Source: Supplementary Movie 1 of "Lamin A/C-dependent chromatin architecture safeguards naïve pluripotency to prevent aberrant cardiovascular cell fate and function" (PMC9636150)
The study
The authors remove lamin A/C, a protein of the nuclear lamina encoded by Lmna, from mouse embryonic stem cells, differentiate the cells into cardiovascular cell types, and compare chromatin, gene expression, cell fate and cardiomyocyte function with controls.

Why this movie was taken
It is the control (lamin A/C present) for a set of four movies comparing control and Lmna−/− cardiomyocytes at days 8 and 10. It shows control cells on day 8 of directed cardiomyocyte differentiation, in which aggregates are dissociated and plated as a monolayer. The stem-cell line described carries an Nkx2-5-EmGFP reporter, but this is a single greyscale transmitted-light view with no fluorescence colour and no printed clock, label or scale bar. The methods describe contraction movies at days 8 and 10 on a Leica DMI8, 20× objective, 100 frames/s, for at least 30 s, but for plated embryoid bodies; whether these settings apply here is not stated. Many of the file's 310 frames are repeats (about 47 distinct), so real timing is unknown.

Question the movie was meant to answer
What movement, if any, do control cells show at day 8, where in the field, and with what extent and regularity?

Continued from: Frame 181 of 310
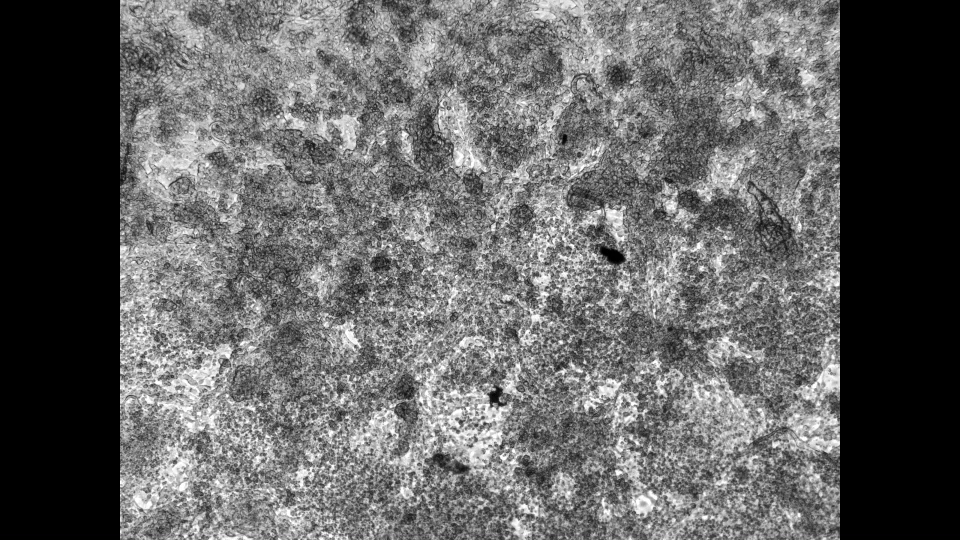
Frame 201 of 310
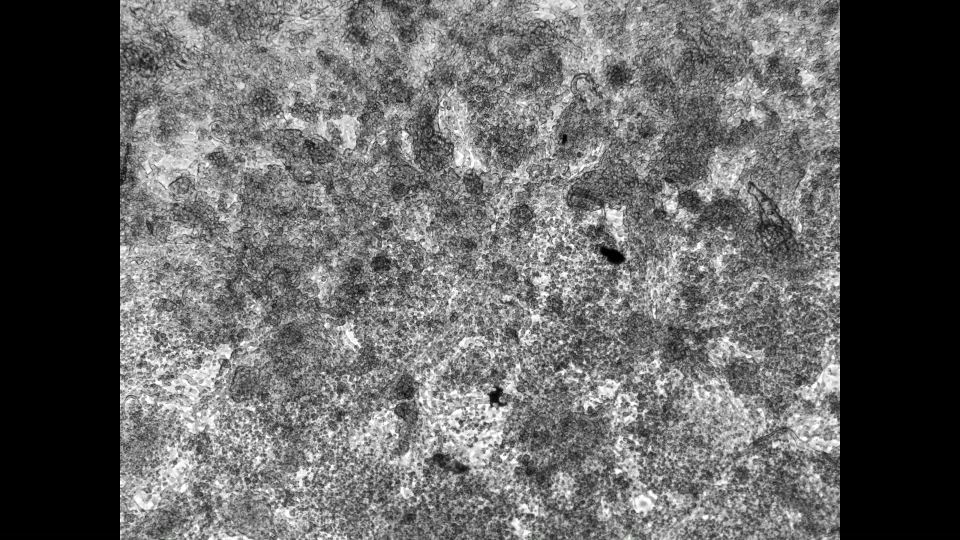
The lobe rests throughout, creased and long, while other parts of the sheet contract. The dense patch beside the star-shaped dark body draws together until it has lost about 3% of its area, over successive pictures rather than in one abrupt step. At the end the net-like strip compacts into a darker mesh and the thick tissue farther out behind the lobe shortens, together with outlying corner and edge patches. The outer margin of the column-side band changes too.

The strip and outer tissue had also shortened before the lobe in the previous beat, so this is probably the early phase of another one. The lobe's own contraction may follow after the sampled moment, or excitation may fail to reach it. The slow shortening beside the star-shaped body again fits either a sustained contraction or a beat sampled at slightly different phases.

The column itself stays long and still. The lobe's hold is a resting pose, so it gives no contraction duration.

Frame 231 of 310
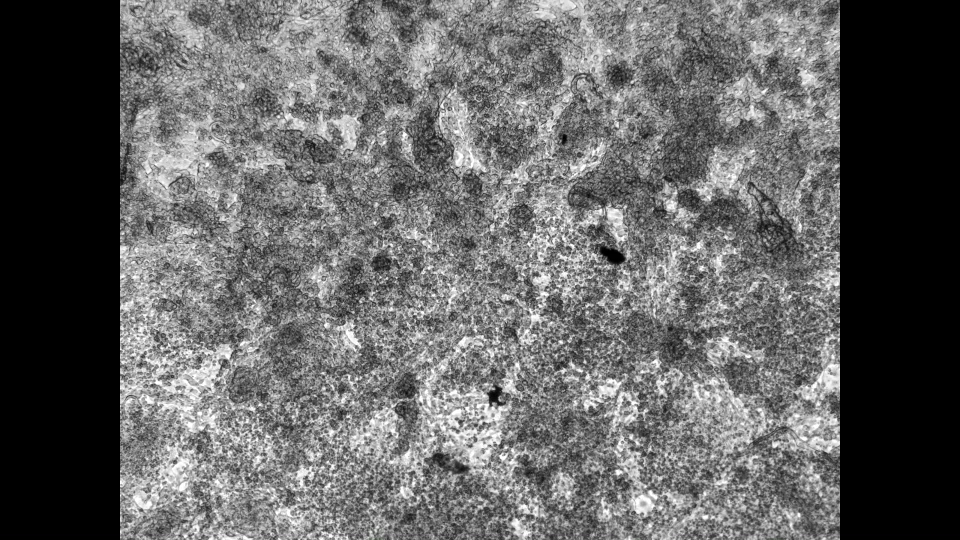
The sheet passes through near-complete rest and then contracts on both sides at once. First the net-like strip, the outer tissue and the dense patch beside the star-shaped dark body release. One picture later almost everything is quiet except an edge patch. In the last, the strip and outer tissue shorten again, and the column snaps toward its base and compresses by about 1%, with the band below it moving as well.

The column had been still or had changed only gradually, so an abrupt contraction alongside the lobe side is new. Its shape now resembles the compressed shape it reached slowly before. Probably this side has become entrained to the same rhythm as the strip, or its own rate has changed enough to be caught differently.

The lobe moves without shortening: it is pulled bodily toward the thick tissue behind it and its creases weaken. Force there therefore comes at least partly from neighbouring muscle. About an eighth of the sheet shifts clearly.

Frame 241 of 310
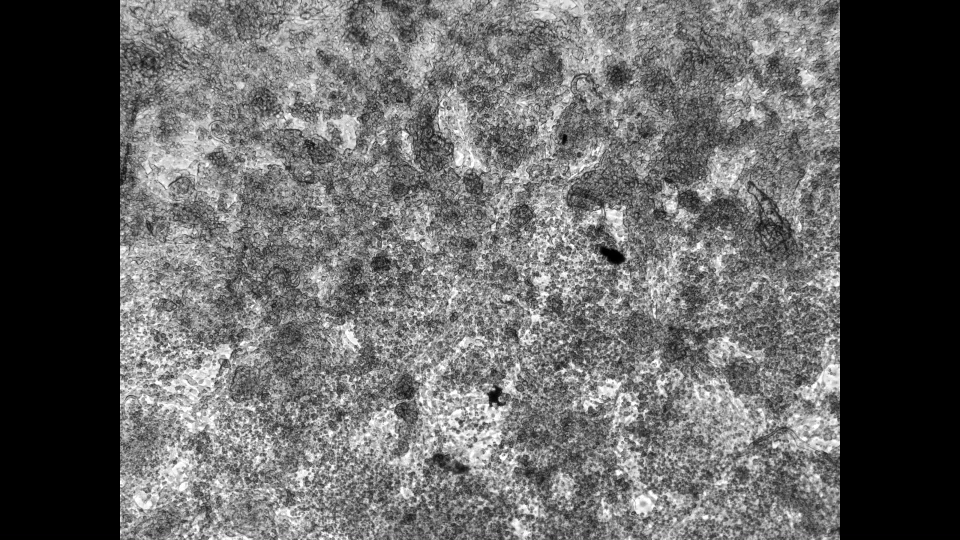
Both sides relax together. The lobe slides back to its free edge and regains its folds, the net-like strip spreads, and the column moves away from its base and lengthens. The band between the column and the star-shaped dark body recoils in the same step. About a seventh of the sheet moves clearly, and the resting pose before the contraction is almost fully restored, so the column's compressed state is reversible.

Probably calcium falls in both groups within the same interval between samples. Shared excitation would explain that, as would two groups that happen to be in step; purely passive linkage is less likely because the column stayed still during the lobe's strongest earlier contraction.

The far-corner patch does the opposite and contracts by almost 3% as the others let go. It had also shortened while the lobe relaxed in an earlier cycle, so a persistent phase difference is likely, through delayed conduction or a different pacemaker.

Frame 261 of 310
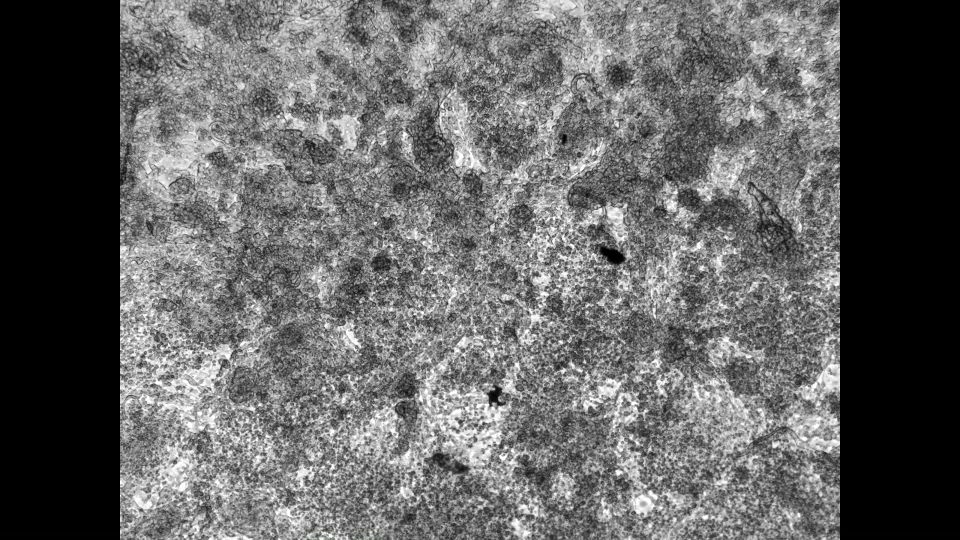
Both sides rest and then contract together again. At the end of the interval the column draws toward its base, tissue at the middle and lower part of the adjoining band pulls inward, and the net-like strip and outer tissue behind the lobe shorten. About a sixth of the sheet moves clearly, more than in the earlier lobe-side beats. Between these contractions the far-corner patch releases and outlying edge patches shorten while the main groups rest, so the whole sheet does not beat as one.

The lobe is drawn toward the tissue behind it, which widens the gap and stretches its free end; its creases shorten and converge as a result. That places an active source of pull behind the lobe, although muscle within the lobe may also be active.

Probably the column and strip sides now share excitation, or two pacemakers are locked in step. Their contraction recurs thirty frames after the last, although missed beats cannot be excluded.

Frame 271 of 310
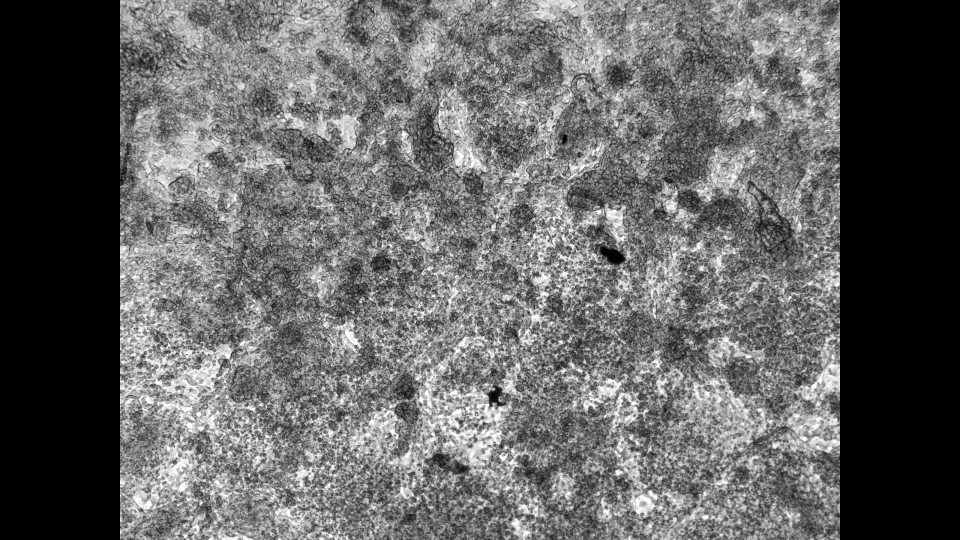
The column and lobe sides relax together once more. The column lengthens away from its base, the adjoining band spreads, and the strip and outer tissue return to their resting shapes. The lobe, no longer pulled toward the tissue behind it, recoils to its free edge, and its creases become longer and more parallel. About a sixth of the sheet moves, and the main areas come back close to the pose they held before the contraction.

Probably calcium has been cleared and cross-bridges have detached in both groups before the next sample. The joint release repeats the one in the preceding cycle, which supports shared excitation or locked pacemakers over chance alignment. It says nothing about delays shorter than the gap between pictures.

The far-corner patch is again partly contracted during this release, although less than in the preceding cycle. Its lag behind the main groups has persisted, but its changing extent suggests that its timing is drifting relative to theirs.

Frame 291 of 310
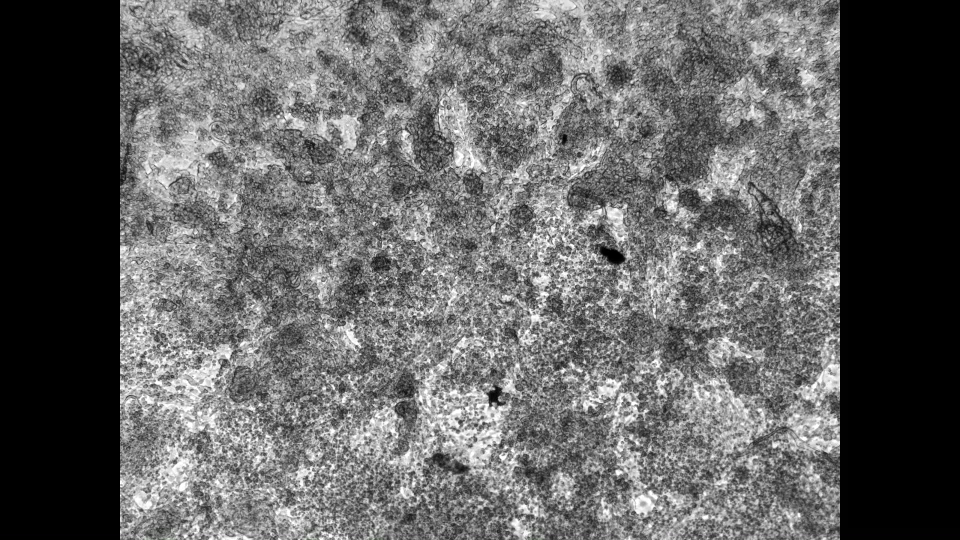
A third joint contraction follows a rest, but it is caught at a different phase. The lower part of the column-side band draws together by more than 2%, while the column is hardly compressed and shifts slightly away from its base, opposite to its two previous movements. The net-like strip and outer tissue shorten as before, and the lobe is again pulled toward the tissue behind it, shrinking its creases to a short streak. About a sixth of the sheet moves clearly.

Probably force on the column's side develops in the lower band before it reaches the column, so this picture shows an earlier moment of a travelling contraction. An altered path of excitation could give the same pattern. The lower band's and column's poses resemble those near the start of the movie, when compression sat in the lower band.

Edge patches contract in the resting picture before this, still out of step with the main groups. The strip's compaction is contraction at the same time as the lobe's movement, not tension left over from an earlier release.

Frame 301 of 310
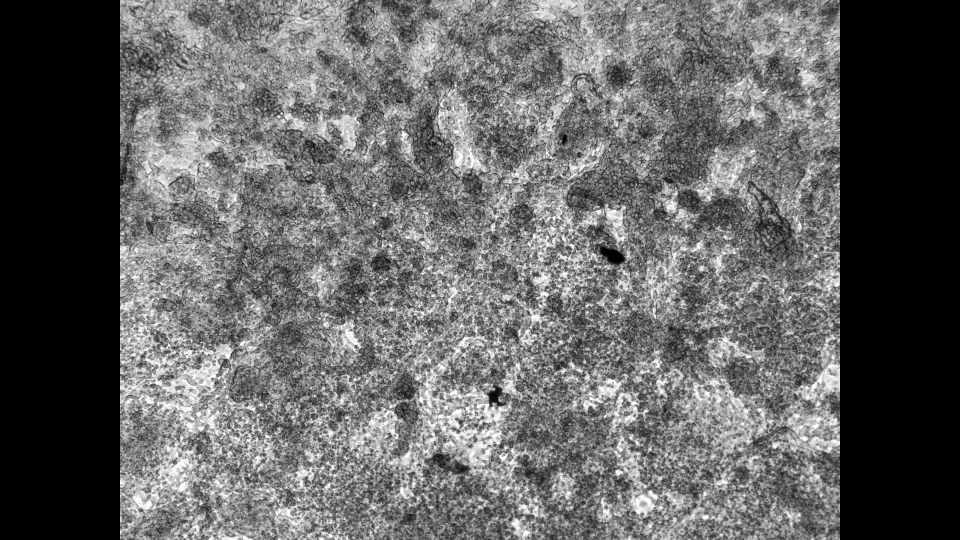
Contraction passes along the column side while the lobe side relaxes. The lower part of the band spreads, but the column now moves toward its base and tissue beside it draws together, so the focus has shifted from the lower band to the column's surroundings between two successive pictures. The same order appeared gradually earlier in the movie. A travelling activation is therefore likely, unless a missed beat separates these pictures.

The lobe recoils to its free edge and regains its creases, the net-like strip spreads, and the outer tissue lets go. These now release together, probably as calcium falls and cross-bridges detach. The column side has not finished, which places part of its contraction later than the strip's.

About a sixth of the sheet moves, while rounded islands between the bands, including the one around the large dark body, stay almost still. Close return to rest on the lobe side supports repeated elastic beating rather than remodelling.

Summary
These day-8 control cells, which still have lamin A/C, form a crowded sheet that contracts at several foci and recoils. Probably spontaneous excitation releases calcium, actomyosin shortens groups of cardiomyocytes, junctions and matrix pull on neighbours, and calcium removal allows recoil. Neither calcium nor sarcomeres are visible.

New pictures appear every ten file frames, giving 31 evenly spaced samples in the file. A thick lobe beside a small gap is creased at rest and loses or shortens its creases when it contracts or is pulled: frames 1, 31, 61, 91–101, 131, 171, 231, 261 and 291. It rests between these. A net-like strip and outer tissue contract with it from about 101, but also at 161 and 201, when the lobe is at rest. The band and dense column on the other side change gradually up to about 160, with compression passing from the lower band to the column; from 231 they contract abruptly with the strip side at 231, 261 and 291.

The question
Largely answered. Control tissue beats at day 8. Movement occupies several bands and outlying patches, not just the lobe: about half the sheet shifts visibly at some time, while rounded islands between the bands hardly move. Extent is modest, up to roughly half a small cell's width, with local area changes of about 2–5%. On the strip and lobe side, contractions recur every 30–40 frames, about 3.2 samples, which is compatible with a steady rhythm. Because the sampling is so sparse, hidden beats are possible and the true rate and contraction duration cannot be read. Different patches keep different timing, so the sheet does not beat as one. One control movie cannot show what loss of lamin A/C does.

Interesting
The column-side band first changes slowly, then beats abruptly, passing through similar shapes. Probably it was beating at nearly a whole number of cycles per sample and later changed rate, perhaps becoming entrained to the strip side. In the day-10 control movie, which has about 11 pictures per beat, taking every 11th or 12th picture turns ordinary beats into the same sort of slow drift. A genuinely slow contraction is the alternative. Confidence is high for the change in pattern, moderate for the sampling explanation. Calcium imaging at full frame rate would decide.

The strip and outer tissue contract before the lobe at 161–171, and an outlying corner patch often contracts as the lobe relaxes. Separate pacemakers or slow conduction could explain this; in cultured networks, fibroblasts linking cardiomyocytes slow conduction and synchrony can lapse (PMC3123623). Confidence is high for the differing phases, low for the cause. Pacing one patch and connexin-43 staining would help.

Quiet islands lie between moving bands. They may be non-muscle cells, immature cardiomyocytes, or muscle too well anchored to shorten visibly. Confidence is high for the stillness, low for the reason. Nkx2-5-EmGFP imaging and troponin staining, with electrical stimulation, could separate these.

